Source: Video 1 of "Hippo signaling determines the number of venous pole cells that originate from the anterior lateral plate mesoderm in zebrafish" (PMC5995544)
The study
The authors use zebrafish mutants, reporter lines and live imaging to ask whether Hippo signalling influences how many heart muscle cells form, and from which part of the early mesoderm those cells come.

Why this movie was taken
It follows normal development, with no mutation or treatment stated. The embryo is TgBAC(hand2:GFP), in which cells with an active hand2 promoter make GFP (shown in grey); hand2 is expressed in the lateral plate mesoderm. Single panel, dorsal view, anterior to the top, 3D-rendered confocal stacks. Magenta spots mark chosen cells at the caudal end of the left anterior lateral plate mesoderm (ALPM), cyan spots those of the right. Track lines are coloured by time, blue (0 h) to red (12 h). Filming runs from 14 hours post-fertilization (10 somites) to 26; the printed clock (h:min:s) starts at 0:00:00 and ends at 12:11:15. Scale bar 80 µm.

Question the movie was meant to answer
What happens to the marked cells of the left and right caudal ALPM over these 12 hours, and where are they at the end?

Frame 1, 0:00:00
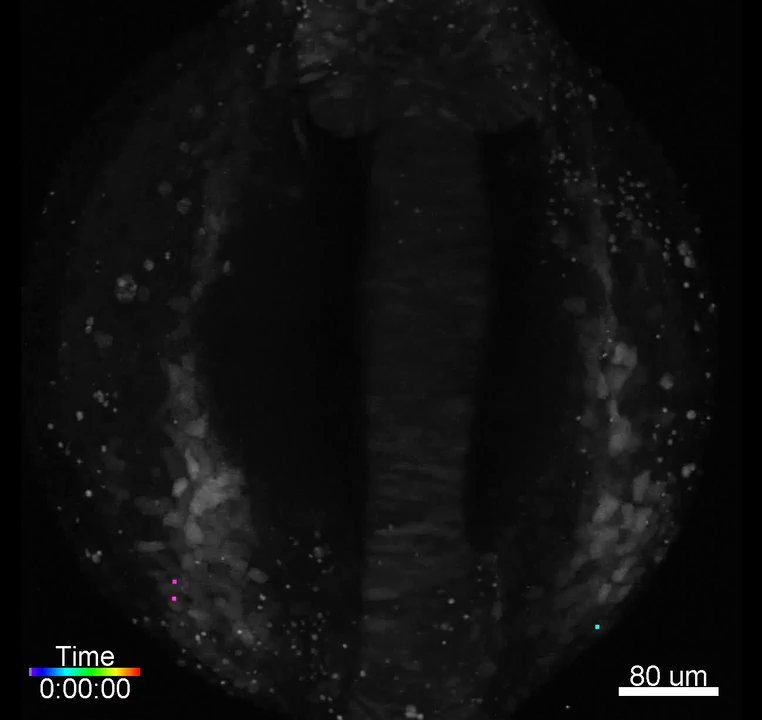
The anterior lateral plate mesoderm (ALPM) is still two separate sheets, one on each side of the embryonic axis, and no heart has formed. The hand2 reporter outlines both: GFP-positive cells form a thin, weak strip beside the head, then a broader, brighter, closely packed population caudally. Between them lies a midline column of elongated, transversely arranged cells, probably the neural keel, with wide GFP-poor territory on either side.

In zebrafish generally, hand2 supports myocardial development. Cardiac precursors from the two sheets move to the midline as cohering epithelia, fuse into a disc by about 20 hpf, and then form a tube with its arterial and venous ends. Hand2-expressing mesoderm is not all cardiac, however; more caudal cells also contribute to the pectoral fin field. GFP therefore marks promoter history, since the protein persists, and does not by itself reveal fate.

The tracks address that ambiguity. Two left cells and one right cell are marked at the caudal, lateral edge of each sheet, where GFP is weaker than in the neighbouring core. Following them should show whether this margin feeds the heart and, if so, which part. Such a source could be where Hippo signalling limits heart muscle number, but this unperturbed embryo can only establish the normal route.

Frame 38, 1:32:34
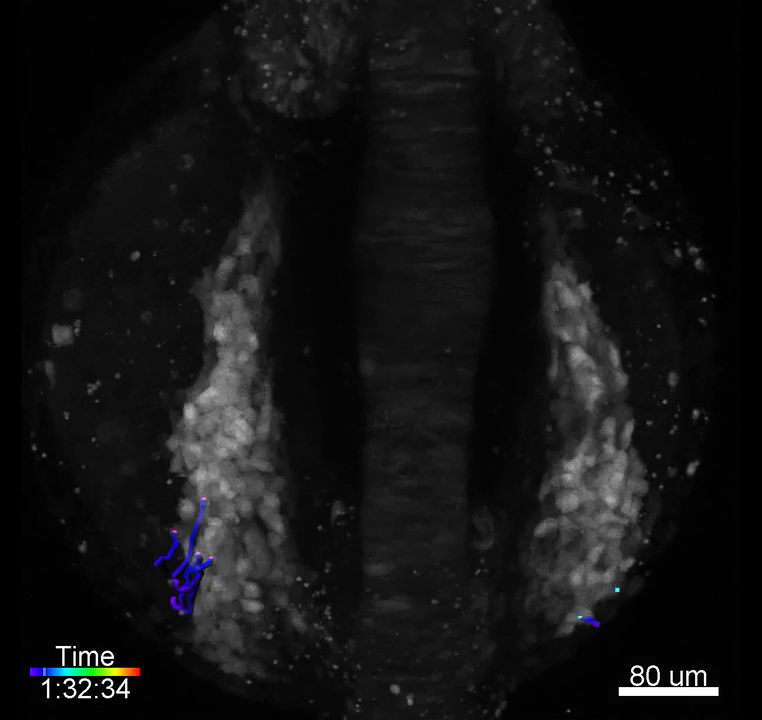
Both sheets are converging on the midline while their cells accumulate hand2-driven GFP. The medial edges have advanced toward the neural keel, and the once thin anterior strips are now broad and packed. The brightening exaggerates this widening by revealing previously dim cells, but the outer margins also shift inward, so the tissue is really moving. The cells stay in close contact, consistent with the collective epithelial migration known in zebrafish; GFP rises through continued synthesis and the protein's stability.

The marked left cells first moved little, then turned anteriorly and slightly medially. The farthest has gone about 70 µm and now lies against the sheet's bright lateral margin, although some of this may be shared tissue drift, since the head has also shifted anteriorly. The right cell has moved only a short way medially. There are now four marks on the left and two on the right: forked tracks suggest divisions, but some marks begin separately and were probably added later. None of the marked cells has reached a heart, which has not yet formed.

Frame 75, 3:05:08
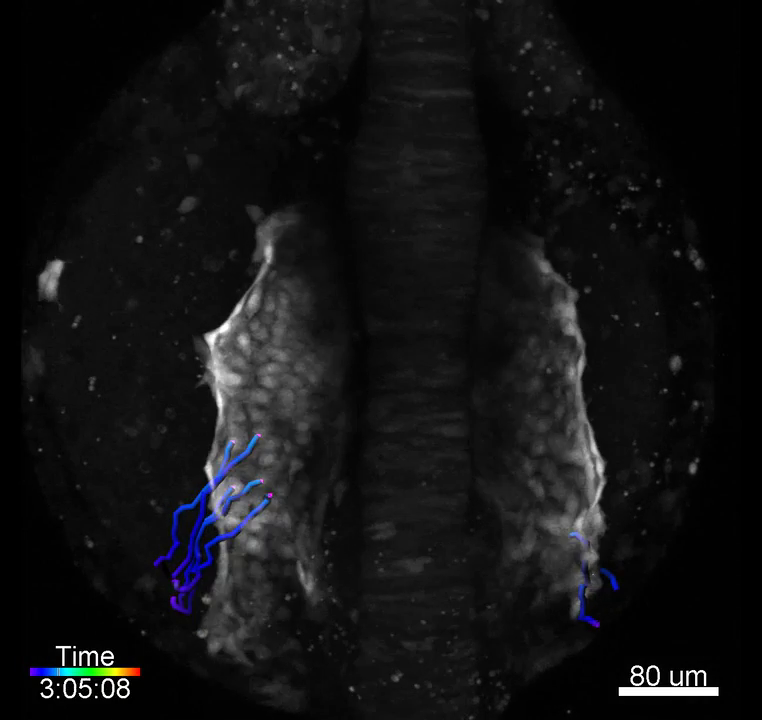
The two mesodermal sheets are becoming compact epithelia as they close on the midline. Their ragged lateral edges turn into smooth, bright boundaries, first patchily and then continuously, while the cells inside settle into a closely packed mosaic and dim medial tissue spreads to the flanks of the neural keel. Each sheet also retracts at its anterior tip. In zebrafish, cardiac precursors polarise as they migrate; the bright rim is probably a fold seen edge-on or stretched marginal cells, since the GFP does not report an actin cable.

The marked left cells have turned toward the midline and now lie inside that rim, the leading one about 65 µm farther on, about twice the rim's inward shift. Lateral cells are therefore entering the sheet's territory, perhaps by turning around its edge, though a projection cannot establish depth. Both marked right cells started later. They have travelled some 50–60 µm, mainly anteriorly, converging on the same stretch of margin; one has just turned inside the rim and the other is partly hidden by GFP-positive tissue. Cardiac fate remains unproven.

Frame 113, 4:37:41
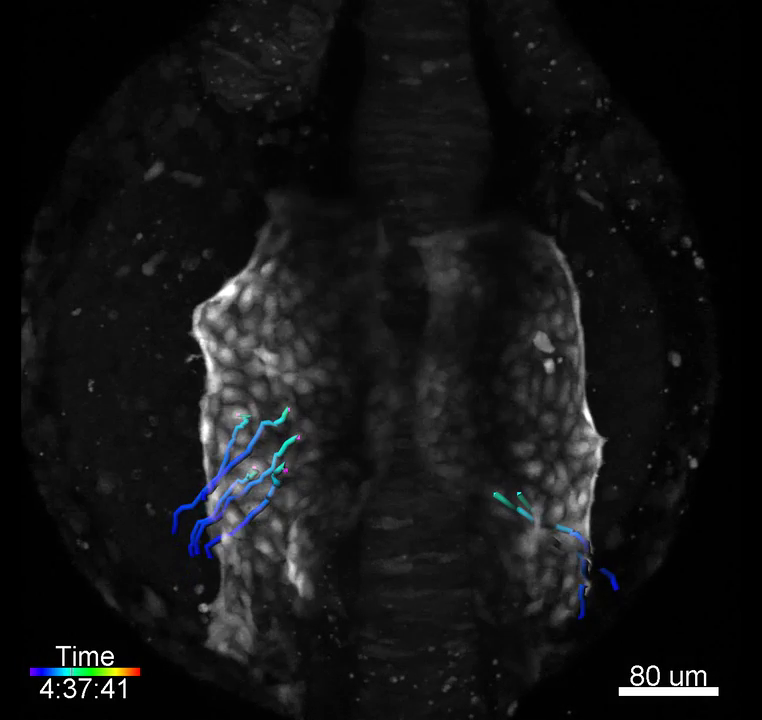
The two cardiac fields are now meeting at the midline. Dim GFP-positive tissue has spread from each mesodermal sheet into the neural keel's territory, presumably beneath it; the right medial edge became obvious first and advanced about 50 µm. A narrow GFP-poor gap still separates the edges anteriorly, and the projection cannot show whether they have fused caudally. The bright lateral rims have almost stopped moving inward. The sheets are therefore widening across the axis, probably through cell rearrangement and addition of lateral cells rather than as rigid plates.

The marked cells support that addition. Both right cells have turned from the margin into the sheet; they were already two separate marks at the edge, so this pair need not come from a division. One shoots inward by about 45 µm in under 20 minutes near 3:25, overtakes the other, pauses, then advances again to lead; the slower one covers about 55 µm in all. The left cells continue anteriorly and medially, but only about 20–45 µm, slower than before. Both groups now lie well inside a near-stationary rim, so more than shared drift carries them. They still trail the midline edge, consistent with late entry into the heart, possibly at its venous end.

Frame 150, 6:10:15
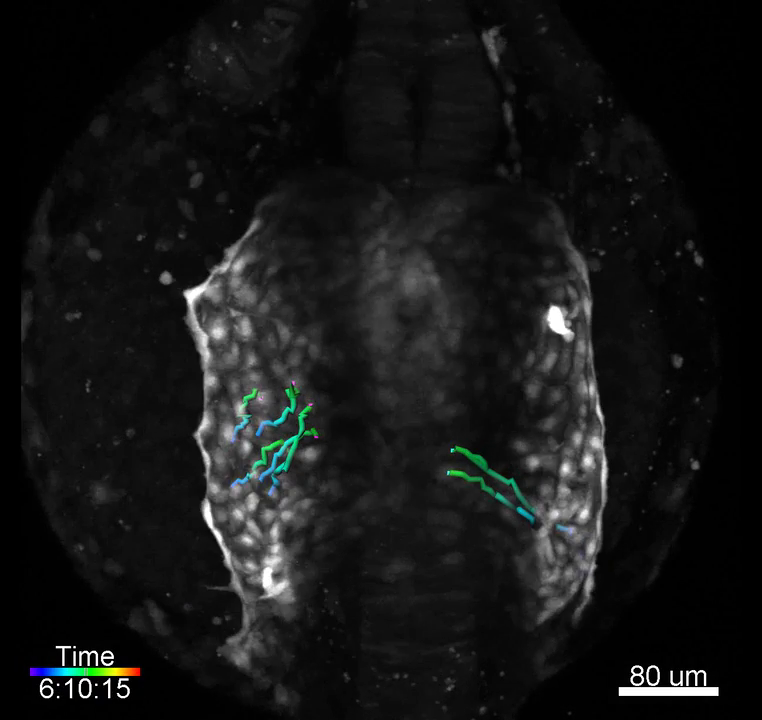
The two cardiac fields now appear joined into a single disc beneath the neural keel. The GFP-poor gap shrinks from a slit to a small hole, and during the first 30–40 minutes hand2-positive tissue closes around its anterior end. A dim ring then consolidates at the midline while the anterior front becomes a continuous arch. In zebrafish, such a ring forms at about 20 hpf around endocardial precursors and becomes the heart cone; the hole is probably that central region, though endocardium is unlabelled here.

The marked cells keep moving while the lateral rims stay nearly still or, on the right, shift slightly outward, so the sheet's edge is not carrying them. The right pair travels a further 40–65 µm, mainly medially, nearing the midline caudal to the ring. The left cells advance only about 20–40 µm, mostly anteriorly, with some turning medially late. This difference may reflect left–right asymmetry or different starting positions. Both groups remain outside the ring, still consistent with late, venous-end entry.

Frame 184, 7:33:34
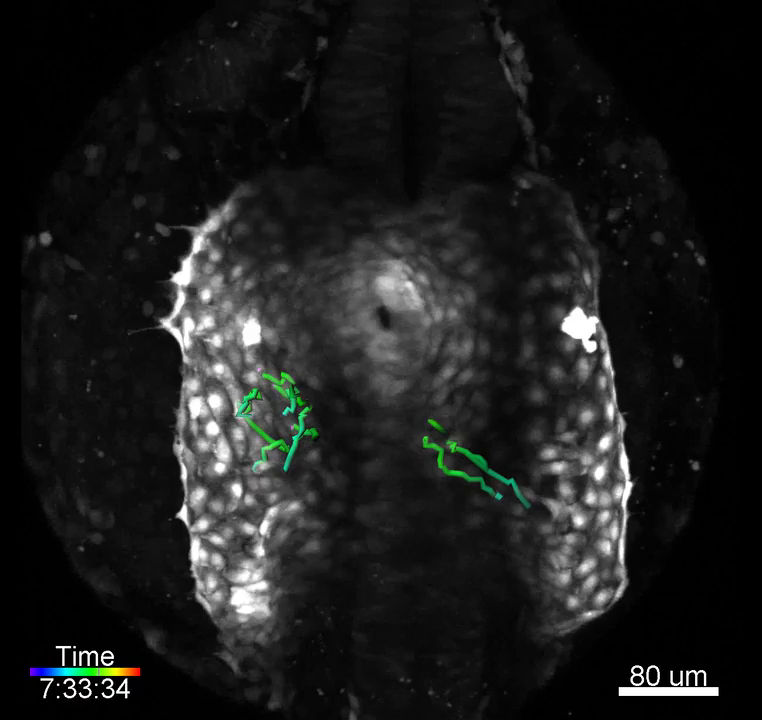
The fused disc is becoming a heart cone. The dim ring has consolidated into concentrically arranged cells around a small, sharp opening, and a brighter crescent builds along its anterior right edge, probably where tissue thickens or stacks as the cone rises. The opening moves about 20 µm left, roughly half of which the head shares. The remainder could be the start of leftward jogging, known at this stage in zebrafish, but it is too small to be sure.

The lateral rims, meanwhile, spread outward by roughly 15–20 µm each, with spiky protrusions on the left. This flank is therefore separating its behaviour from the converging centre, and may be pericardial or other non-cardiac mesoderm.

The right marked cells turn from medial to anterior travel and advance about 30 µm toward the cone's caudal margin, supporting venous-end entry. The left cells stall or bend laterally, partly with their spreading sheet; one abrupt 40 µm lateral step could be a tracking error. Neither group has reached the opening.

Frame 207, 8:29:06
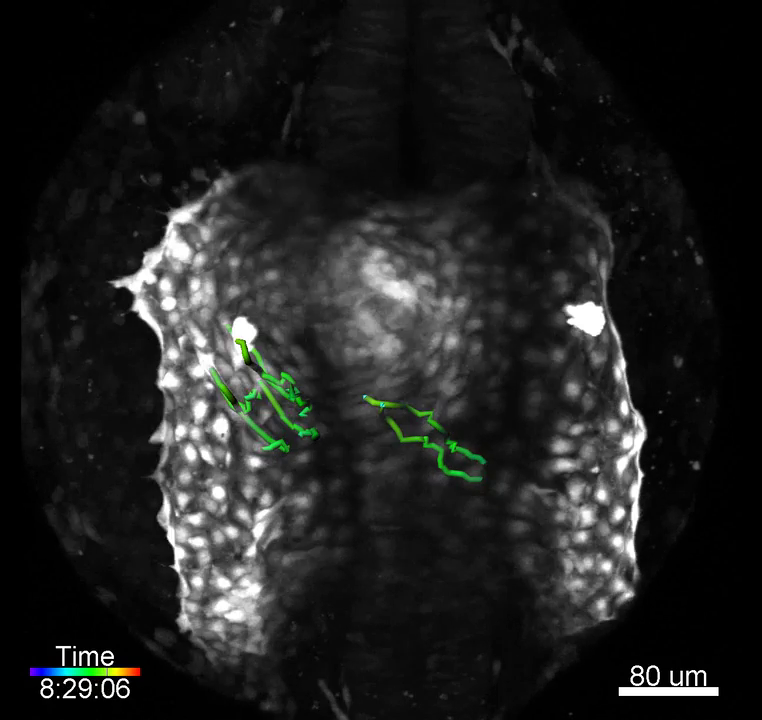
The heart cone is closing and thickening, and the movement around it now has a rotational sense. The sharp opening blurs over the first half hour and is then lost among overlapping GFP-positive cells; it may have narrowed, tilted or been covered, which a projection cannot distinguish. The bright crescent broadens into a thick oblique patch, consistent with stacking as the cone rises.

The right marked cells advance steadily about 40–60 µm leftward and slightly anteriorly along the cone's caudal margin. In doing so they cross the embryonic midline, from slightly right of it to about 20–35 µm left, which strengthens the case for venous-end entry. The left cells, stalled before, travel roughly 50 µm anteriorly and laterally. Together these paths run clockwise in dorsal view, matching the clockwise rotation of the cardiac disc known in zebrafish (PMC9492702). However, the opening itself did not shift further left before fading, so jogging remains unproven.

Left-sheet spreading could also explain part of the left cells' path: both rims move outward about 10–15 µm, and more at the left anterior corner, where protrusions lengthen. These left cells may not be joining the cone.

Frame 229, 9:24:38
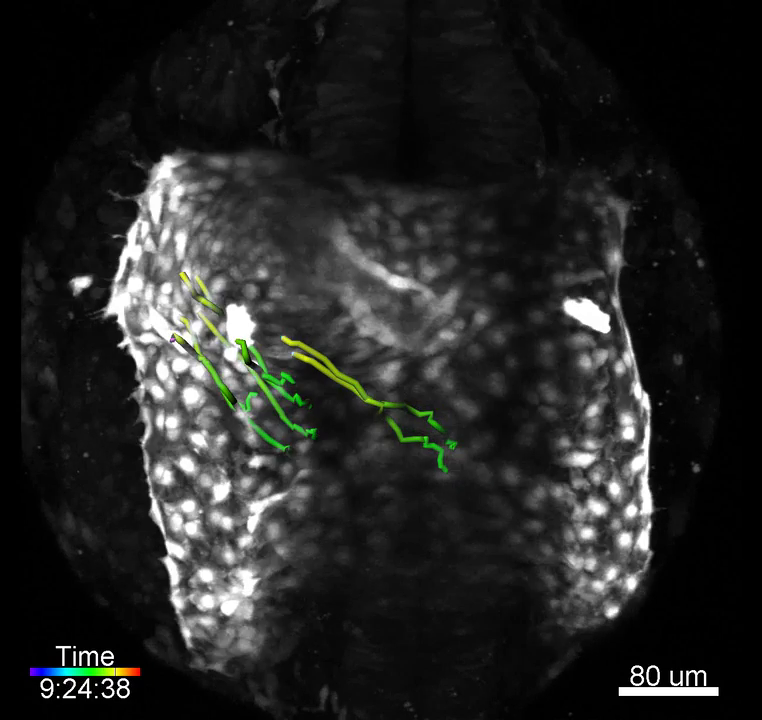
The heart cone is turning into an obliquely oriented tube, and the venous-side tissue behind it is sweeping to the left. The diffuse patch sharpens from about 8:50 into a ridge roughly 95 µm long, running from anterior left to caudal right, with a dimmer wedge on its caudal side. This is probably a cone wall folding or tilting until seen edge-on. Its anterior-left end extends only about 10–20 µm left, depending on where its blurred start is judged to lie, while the head midline stays put; this is suggestive, not decisive, evidence of leftward jogging.

The right marked cells speed up, moving about 80 µm leftward and anteriorly as a pair. They are now some 90–100 µm left of the midline, beyond the cone's dense caudal edge. The left cells advance about 35–55 µm anteriorly and laterally, the leaders outpacing the adjacent rim, so spreading alone does not carry them. This strengthens the clockwise rotation. It also weakens my doubt about the left cells joining: jogging normally displaces atrial cells to the left and anterior of ventricular cells (PMC12539208), though entry is still not visible.

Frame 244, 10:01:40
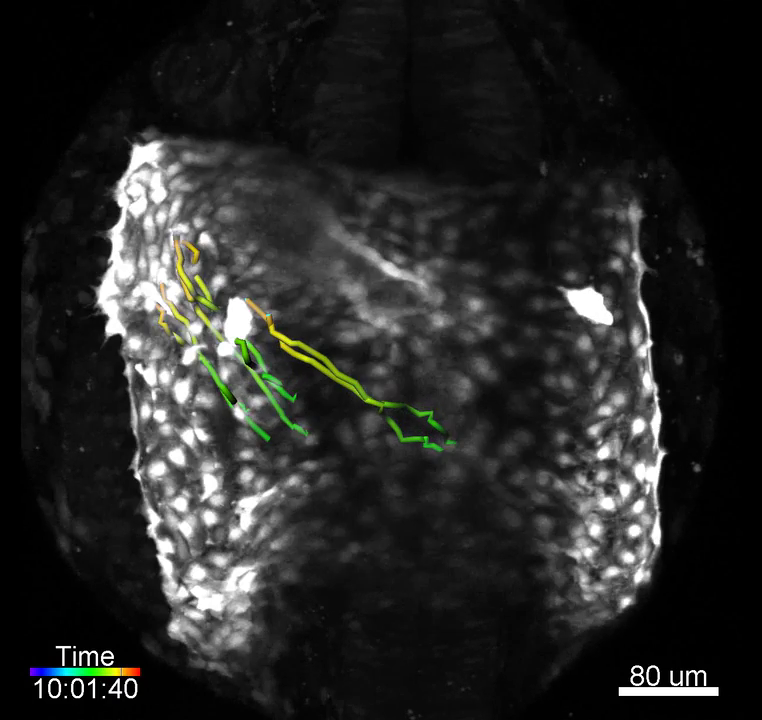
The heart tube is elongating toward the left and anterior, and the marked cells from both sides are now following that course. At about 24 hpf, the zebrafish venous end normally extends this way while the arterial end stays near the midline. The right cells slow from their earlier pace, then turn anteriorly and leftward, covering about 35–45 µm. They have crossed well into the left half, and the gap to the leading left cells narrows from roughly 85 to 60 µm.

The left cells advance about 30 µm, now mainly anteriorly rather than laterally, so they diverge from the adjacent rim, which continues outward. That favours tube extension over sheet spreading as their driver. Elongated cells curve around a smooth, dim territory left of the ridge; this is probably the tube's wall and body, with the marked cells along its outer-left and caudal sides.

The ridge itself shifts left only about 5–10 µm. The remodelling is therefore greater at the venous side than at the cone's core, although depth, and hence true incorporation, is unresolved.

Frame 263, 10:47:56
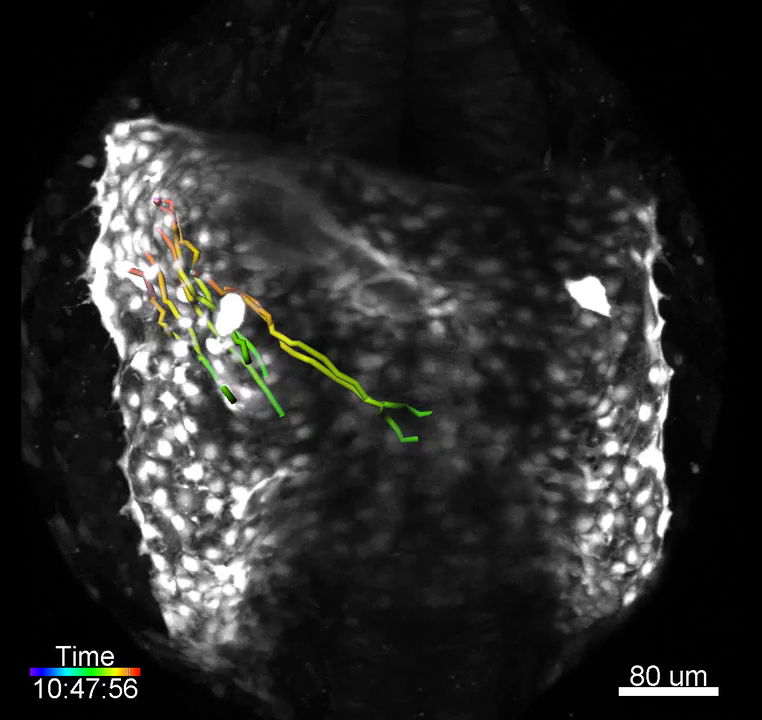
The heart tube is still extending left and anteriorly, and the right marked cells have now entered ground the left cells crossed earlier. The right pair advances steadily by about 50 µm while the head midline stays put, so the embryo is not carrying it. The leading left cells move about 30–35 µm, mostly anteriorly. Both groups therefore follow one course along the tube's caudal-left side, as expected of venous-end cells, though depth is still unresolved.

The left cells are not uniform, however. The most lateral one turns about 25 µm toward the rim, which itself spreads roughly 10 µm there and 20 µm at the anterior corner. It may belong to pericardial or other spreading mesoderm.

Meanwhile the ridge dims and lengthens anteriorly and leftward, and the wedge caudal to it resolves into a ring near the midline. This is probably the wall stretching along the tube while its lumen, perhaps toward the arterial end, comes into view end-on.

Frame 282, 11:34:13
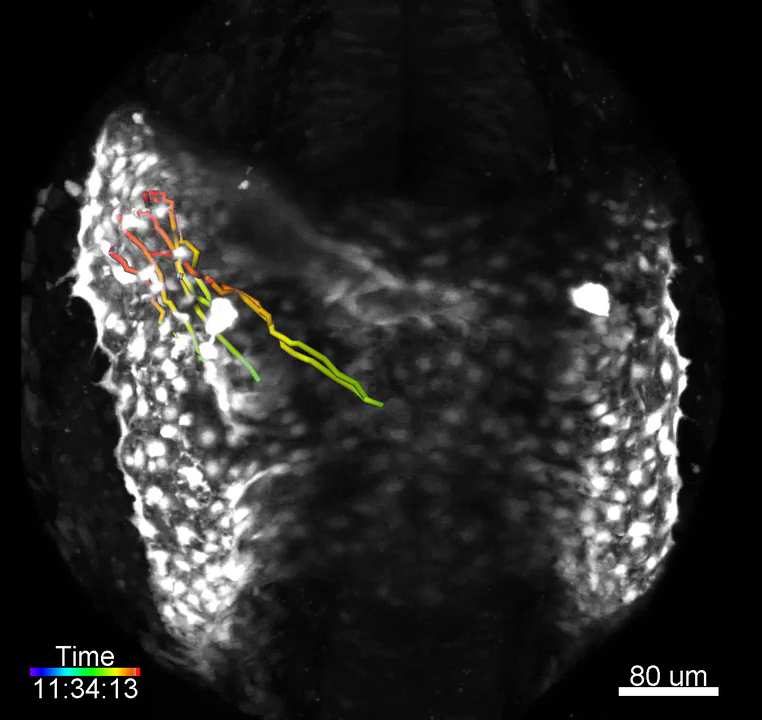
The heart tube's venous side is drawing together cells from both original sheets, while its fastest extension seems to be over. The leading left cell nearly stalls, wandering with a net advance below 10 µm, and its neighbours catch up by roughly 15–35 µm. The leading right cell turns sharply leftward at about 11:10, then slows; both right cells cover about 35–40 µm, at a gentler pace than an hour or two earlier. The leading one now sits among the left cells' tracks. This mingling in the left anterior region fits venous-end entry from both sides, though depth remains unresolved.

The most lateral left cell advances about 20 µm toward the rim, which itself moves outward by about 10 µm, so it still behaves more like spreading, perhaps pericardial, mesoderm.

At the midline, the ring stretches across the axis into a flattened oval as the ridge dims. I read this as the tube's base tilting or opening, probably at its arterial end. The anterior front recedes on the right, and a bright strand sharpens along the left sheet's medial edge, probably a fold separating it from dimmer tissue.

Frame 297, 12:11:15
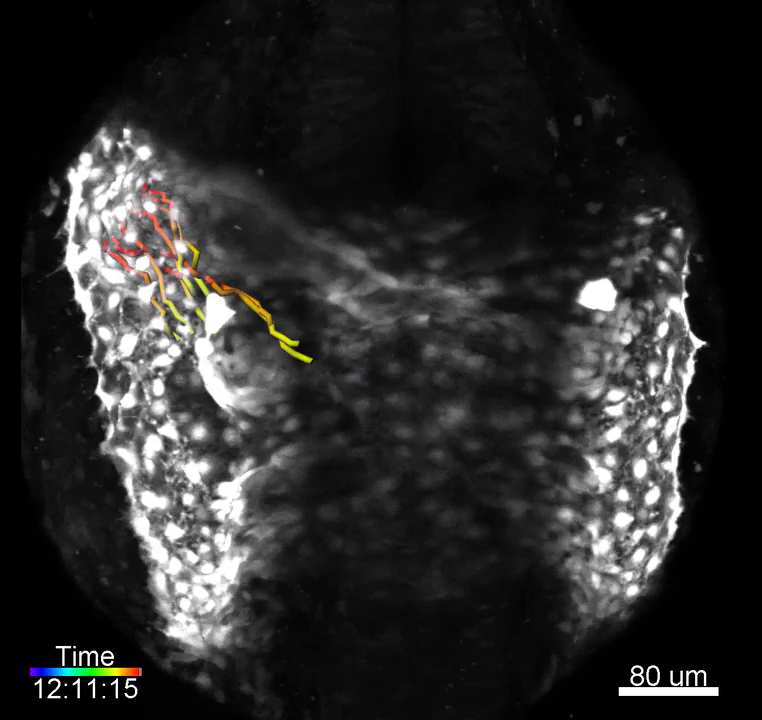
The tube's left-extending end has almost stopped advancing, and marked cells from both sides end together there. The leading right cell moves about 35 µm left by roughly 11:50, then stalls beside the most lateral left cell; its partner follows less far. The left cells move only about 5–12 µm. The most lateral one stays put while the anterior-left rim spreads about 10 µm away, which weakens my earlier reading that it belongs to spreading mesoderm.

The dim tube now runs obliquely from the fading oval at the midline to this cluster. In zebrafish the left end is venous, so both caudal ALPM margins probably supply that end, the right cells by crossing the midline. Projection and the reporter's breadth leave actual incorporation and muscle identity unproven.

Both rims keep spreading, and cells in the left sheet separate into a looser network, as expected of a thinning, perhaps pericardial, layer. The left medial strand thickens into a crescent around a rounded dim mass, possibly a fold or pharyngeal arch mesenchyme.

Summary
Two hand2-positive sheets meet to build one heart, while their caudal margins supply later-arriving cells. At 0:00 the sheets lie apart, and the marked cells sit at their weakly GFP-positive caudal-lateral edges. By 1:32 the sheets are converging as GFP accumulates, and by 3:05 they are compact, smooth-rimmed epithelia. The midline edges close in at 4:37. By 6:10 the fields appear joined around a small central hole, which probably surrounds endocardial precursors.

A heart cone forms around 7:33 and thickens by 8:29. By 9:24 it appears to tilt into an oblique tube, which extends left and anteriorly. Marked cells trail the midline edge, then follow a clockwise path in dorsal view: the right cells cross behind the cone while the left cells move anteriorly and laterally. The right cells are fastest, about 1.5 µm per minute, at 8:29–9:24, then slow progressively. The paths fit the clockwise rotation that accompanies jogging (PMC9492702). Extension has nearly stopped by 12:11. Meanwhile the lateral rims reverse, the right from about 5 h and the left from about 6 h, and spread outward by some 70–85 µm, probably as pericardial or other non-cardiac mesoderm; lateral hand2 reporter cells are known to crawl over the yolk to form pericardium (PMC8967825).

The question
Marked cells from both caudal margins enter the sheets (left by 3:05, right by 4:37), move toward the midline and then diverge. The right cells cross the midline behind the cone between 7:33 and 8:29 and are 90–100 µm to its left by 9:24. The left cells remain on the left and travel anteriorly. Both groups end clustered at the left-anterior end of the presumed tube (12:11), where the venous pole normally lies. The movie answers the positional question clearly, for a few cells in one embryo. It answers only partly whether they become venous-end (atrial) heart muscle: depth, muscle identity and incorporation are not shown, and some tracks may contain additions or errors. It does not test Hippo signalling.

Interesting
1. The lateral rims reverse from inward to outward movement and extend protrusions while the centre remodels. This could mark separation of pericardial from cardiac mesoderm, or pull on the tube. I am confident of the movement, not its role. Laser-cut one rim and measure recoil and tube extension; fate-map rim cells.

2. Right cells travel roughly 465–495 µm net and left cells about 285–320 µm, including any drift, and at 8:29–9:24 the right cells are also the faster (about 80 against 35–55 µm). In the cone itself, left cells normally migrate faster (PMC12539208), so these late caudal cells may obey a different rule, or simply have farther to go. Confidence is moderate, since starting positions differ and few cells were tracked. Track matched cells in embryos lacking southpaw, the left-sided Nodal signal.

3. The presumed cardiac tissue stays dimmer than the lateral sheets, even at 12:11. Cells may lower hand2 activity as they become cardiac, or lie deeper beneath neural tissue, where light is lost. Confidence in a real expression difference is low. Quantify hand2 transcripts in sections, and compare GFP with a ubiquitous nuclear reporter from dorsal and ventral views.

